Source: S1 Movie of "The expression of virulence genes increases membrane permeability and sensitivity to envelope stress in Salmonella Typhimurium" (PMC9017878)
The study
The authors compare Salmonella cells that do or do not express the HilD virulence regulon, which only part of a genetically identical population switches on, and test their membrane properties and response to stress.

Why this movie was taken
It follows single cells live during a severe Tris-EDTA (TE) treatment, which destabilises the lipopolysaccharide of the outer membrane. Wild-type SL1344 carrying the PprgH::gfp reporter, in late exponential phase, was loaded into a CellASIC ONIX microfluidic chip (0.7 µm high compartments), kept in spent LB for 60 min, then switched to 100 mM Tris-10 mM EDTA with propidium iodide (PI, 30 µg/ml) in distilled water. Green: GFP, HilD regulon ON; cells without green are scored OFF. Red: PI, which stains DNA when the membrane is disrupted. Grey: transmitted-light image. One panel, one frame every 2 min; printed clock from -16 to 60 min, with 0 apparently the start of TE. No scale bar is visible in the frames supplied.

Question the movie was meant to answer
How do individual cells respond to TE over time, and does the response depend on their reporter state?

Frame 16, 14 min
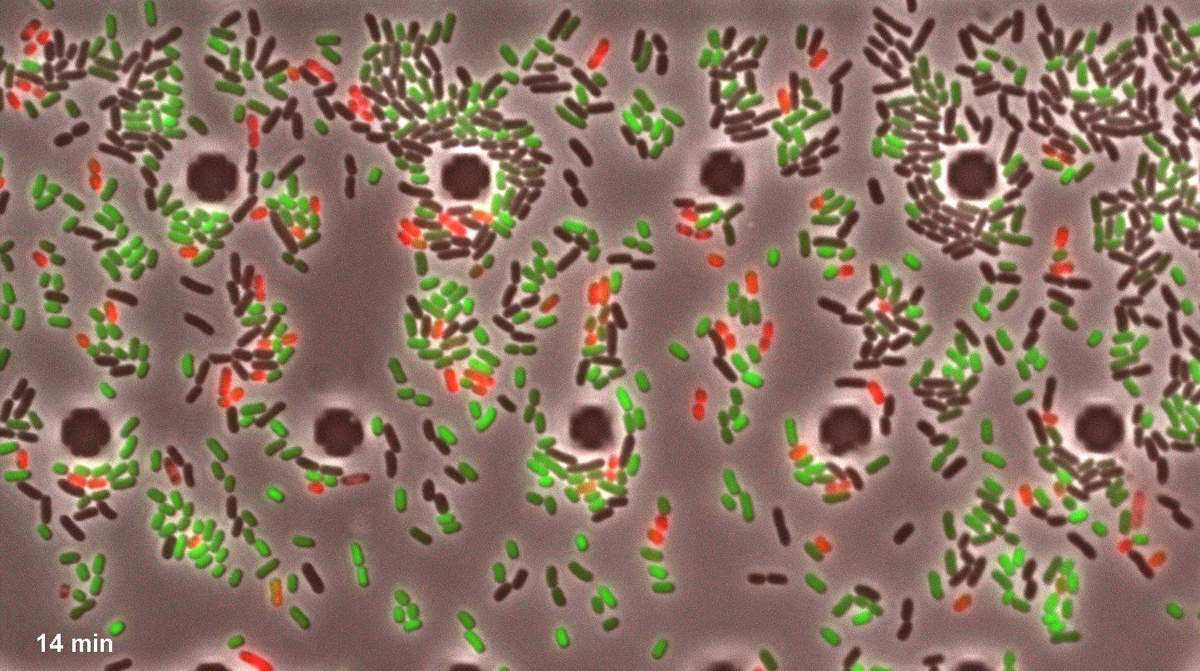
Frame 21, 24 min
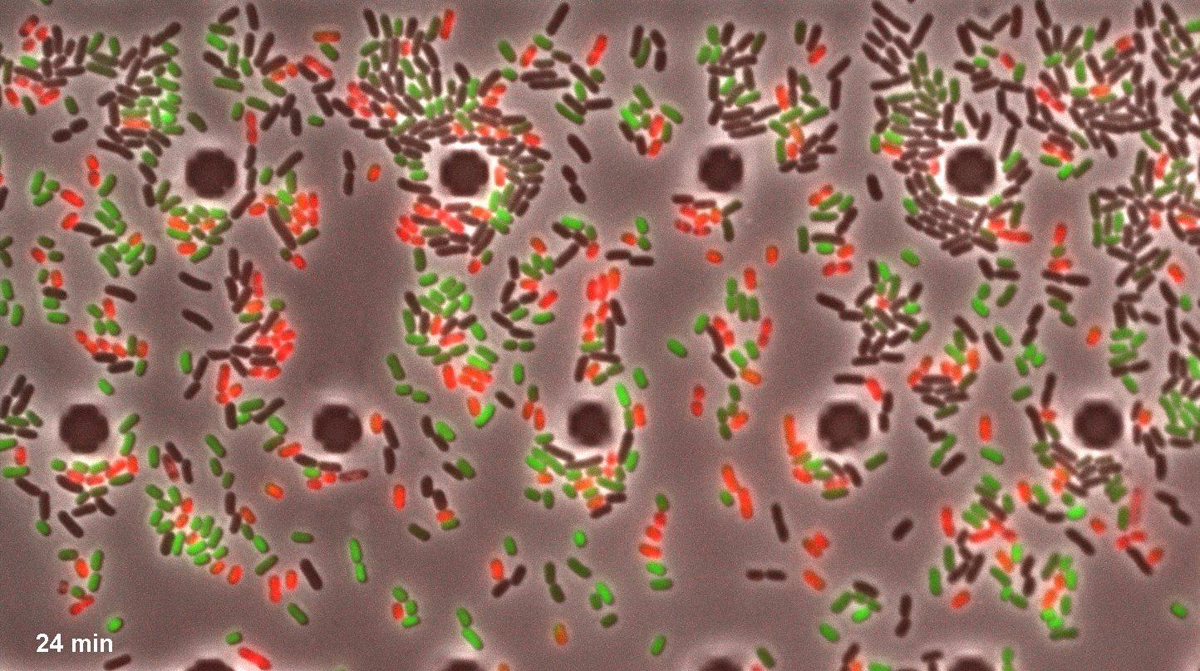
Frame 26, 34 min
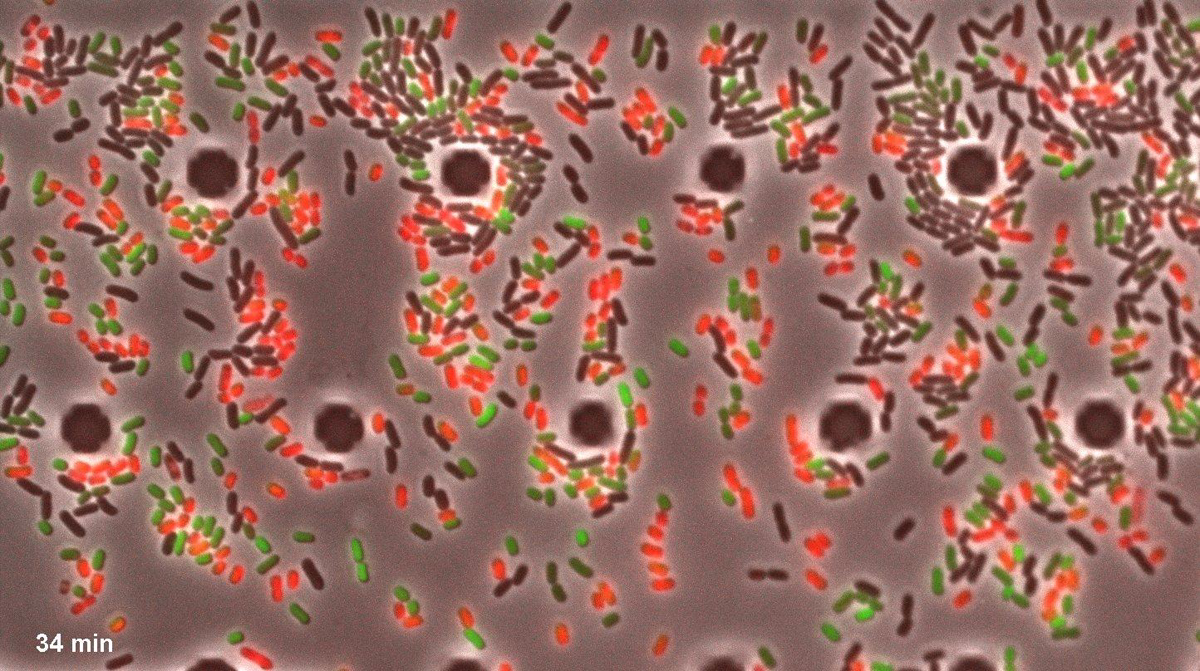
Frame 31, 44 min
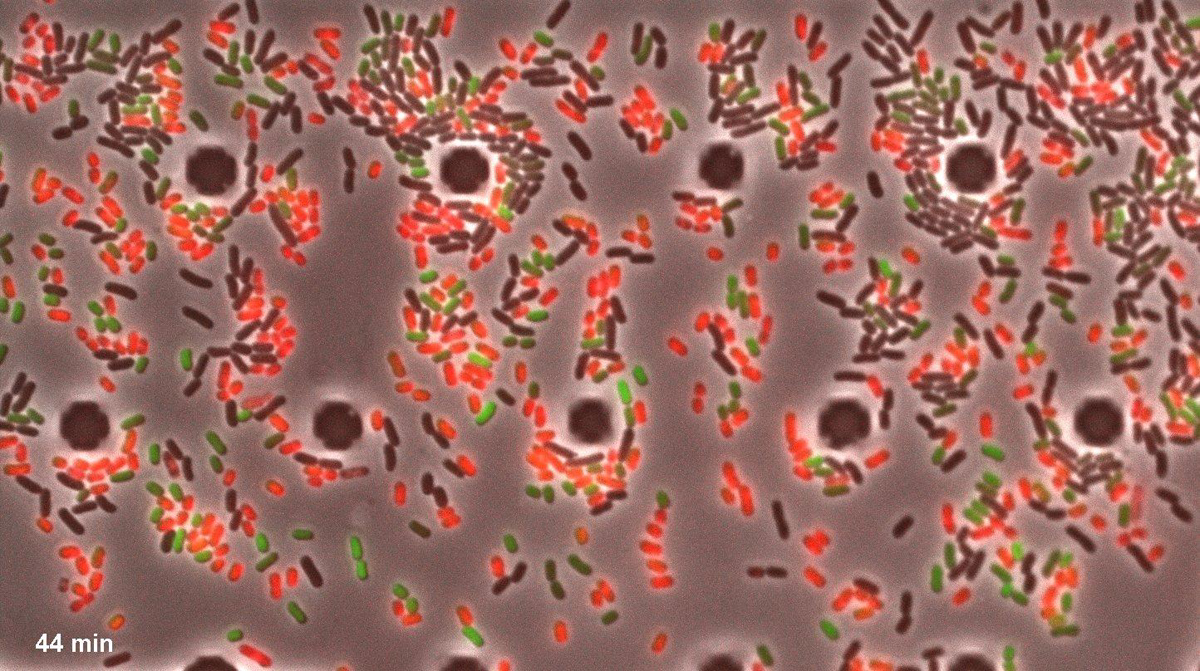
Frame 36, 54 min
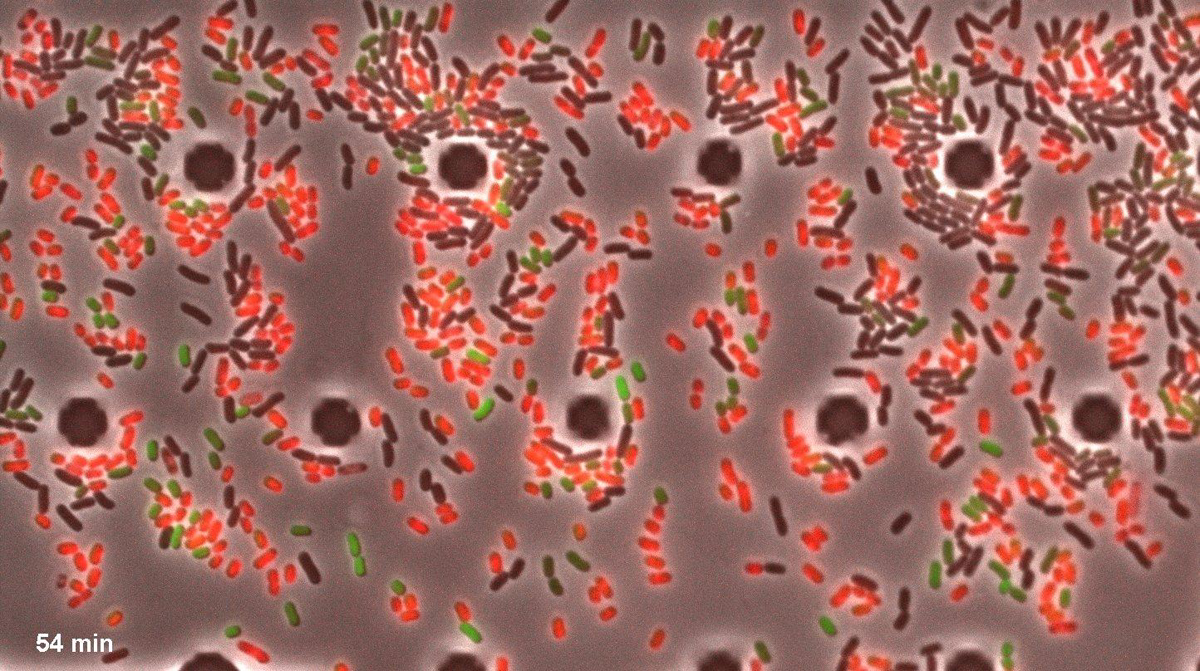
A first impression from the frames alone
The risk of barrier failure in surviving ON cells rises with time in TE and is steepest in the last minutes. My earlier counts give about 14% of ON cells stained by 14 min, 36% by 24, about half by 34, 65% by 44 and 85% by 60. Among cells still sealed, this means roughly a quarter fail per ten minutes in mid-movie, a third between 44 and 54 min, and more than a third in only the last six minutes. If TE simply killed a fragile subset first, the risk should fall. A rising risk fits cumulative damage, for example slow exhaustion of a repair or energy reserve after the LPS is stripped. An exposure-dependent cause, such as phototoxicity or accumulated PI, could give the same curve.

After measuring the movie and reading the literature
Surviving virulent Salmonella fail faster as stress continues
When virulence-expressing Salmonella cells are held in a chemical that strips their outer membrane, the chance that a still-intact cell suddenly leaks rises over the hour in most of them, instead of falling as it would if only a fragile few died first; why it rises is untested.

The tests that would name the cause (less light, dye at the end, TE washout, an energy or LPS readout) cannot be made from this file. The timing can.

ON cells fail abruptly: red jumps to its plateau within a frame or two as GFP falls by more than half. Of 555 red steps, 551 have a GFP drop, median lag zero, so the two colours time one barrier failure.

After merging fragments, 523 of 620 ON cells fail by 60 min. The undeduplicated cumulative curve, 13, 34, 51, 66, 78 and 84% at 14, 24, 34, 44, 54 and 60 min, is close to the first reader's. Among sealed cells the rate per ten minutes climbs through 0.14, 0.29, 0.30, 0.37, 0.41 and 0.56. It rises when only GFP loss is used, in 255 uncrowded cells, and when counting starts at 14, 20 or 30 min, with spatial bootstrap intervals above zero.

Two limits narrow the claim. The last six minutes are not demonstrably steeper than the ten before (1.37-fold, interval 0.77-2.22), and the final frame has few events. And the rise is not universal. It appears in three of four GFP classes (491 cells), but the brightest 129, of which 122 fail, show no trend after 14 min. Brighter cells simply fail sooner: median 24 min against 46 in the dimmest class.

A fixed fragile subset with constant risks would make population risk fall. The frailty fit collapses to none, and one-hit is 31 AIC units worse than a linear or Gompertz rise. Progressive envelope weakening is the likeliest reason, by inference. Repair or energy exhaustion is unsupported by any readout.

Other causes remain. PI background creeps upward, so slow exchange explains some early rise, though a ramp then constant risk fits poorly. Light dose grows with time, and the GFP dependence would suit GFP-linked light damage. Against it, equally lit OFF cells rarely fail (18 of 525), and only 1 of 678 initially green cells lost its GFP before TE. The paper's cytometry estimate of ON death, 44% at 30 min, is near 47.6% here, but its OFF estimate of 19% is not matched. A Sytox blue chip appears to stain mostly after 30 min (by eye).

The paper reports ON-biased death with GFP loss and measures this movie at 0, 30 and 60 min; its S7 plot could not be opened. Delayed failure after outer-membrane damage is known for complement. What is left as new is the rising hazard and its dependence on GFP level: a new case of a known kind, from one field.

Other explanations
1. Slow medium exchange. PI background (possibly with some cell glow) goes from about 0 at 4-6 min to 8.3 at 18, 10 at 24, 12 at 38, 13.8 at 60 min, so TE may ramp too. Explains much of the early rise; ramp-then-constant is 28 AIC units worse and risk still rises after 30 min. A slow TE tail is not excluded. About 15%.
2. Light dose, including through GFP. For: dose rises with time; brighter ON cells fail sooner; the authors limited fluorescence to hourly frames elsewhere to prevent phototoxicity. Against: before TE only 1 of 678 cells green at the start lost over 40% of its GFP and none turned red, though PI was not yet present and pre-TE dose was only 16 min; equally lit OFF cells rarely fail (18 of 525). Cytometry without time-lapse light gives an estimated 44% ON death at 30 min v 47.6% here, but its OFF estimate of 19% does not match the 3% here, so that anchor is loose. It also says nothing about the later rise. About 15%.
3. PI toxicity or accumulation. OFF cells in the same PI survive; Sytox blue also stains late. About 5%.
4. Neighbour glow or threshold. Rejected: GFP-only endpoint, uncrowded cells, three thresholds.
5. Neighbour-triggered failure. Failure times correlate at 6-12 px (r 0.64, 95 pairs) and 12-17 px (0.29, 224 pairs), not beyond 22 px. Sisters or split fragments are simplest; contagion is not excluded. Uncrowded cells still show the rise. About 5%.

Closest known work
Nearest on the phenomenon: PMC9017878 (source, opened): same movie; ON-biased death and concurrent GFP loss, three time points. New here: the 2-min hazard curve, its rise, and its dependence on GFP level.
Nearest on mechanism: PMC11612287 (passages opened): E. coli under complement survive outer-membrane damage for tens of minutes before inner-membrane permeation, attributed to mechanical destabilisation. Same delayed failure; different insult, few cells by AFM, no hazard curve in passages read.
PMC6624276 (passages opened): pre-stress reporter level relates to single-cell time to death under antibiotics; different stress, no hazard shape in passages read.
PMC8372035 (passages opened): beta-lactam bulge lifetimes usually fit an exponential (constant risk); a contrast.
PMC13628624 (passages opened): single-cell PI-onset kinetics under photodynamic treatment.
PMC10504340 (search result only): outer-membrane weakening by protein loss.
My searches found no hazard analysis of bacteria in EDTA. Shouldered survival curves are familiar in microbial inactivation (background knowledge, not checked), so the shape itself is ordinary.

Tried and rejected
First segmentations missed or split clumped cells, replaced in a check. Glow, threshold and crowding as causes of the rise: rejected. One-hit, frailty on constant base, ramp-then-constant, lognormal and normal tolerance: poorer fits. Last-minute acceleration: not supported. A rise in all ON cells: not supported, brightest class flat. Slow leak as predictor in 214 isolated cells sealed at 30 min: red uninformative (rho -0.01, p 0.92), GFP retention weak (rho 0.14, p 0.04). An earlier pre-TE check used cells already chosen as ON at the start of TE, which is circular; redone from frames 1-3. S7 image unavailable.

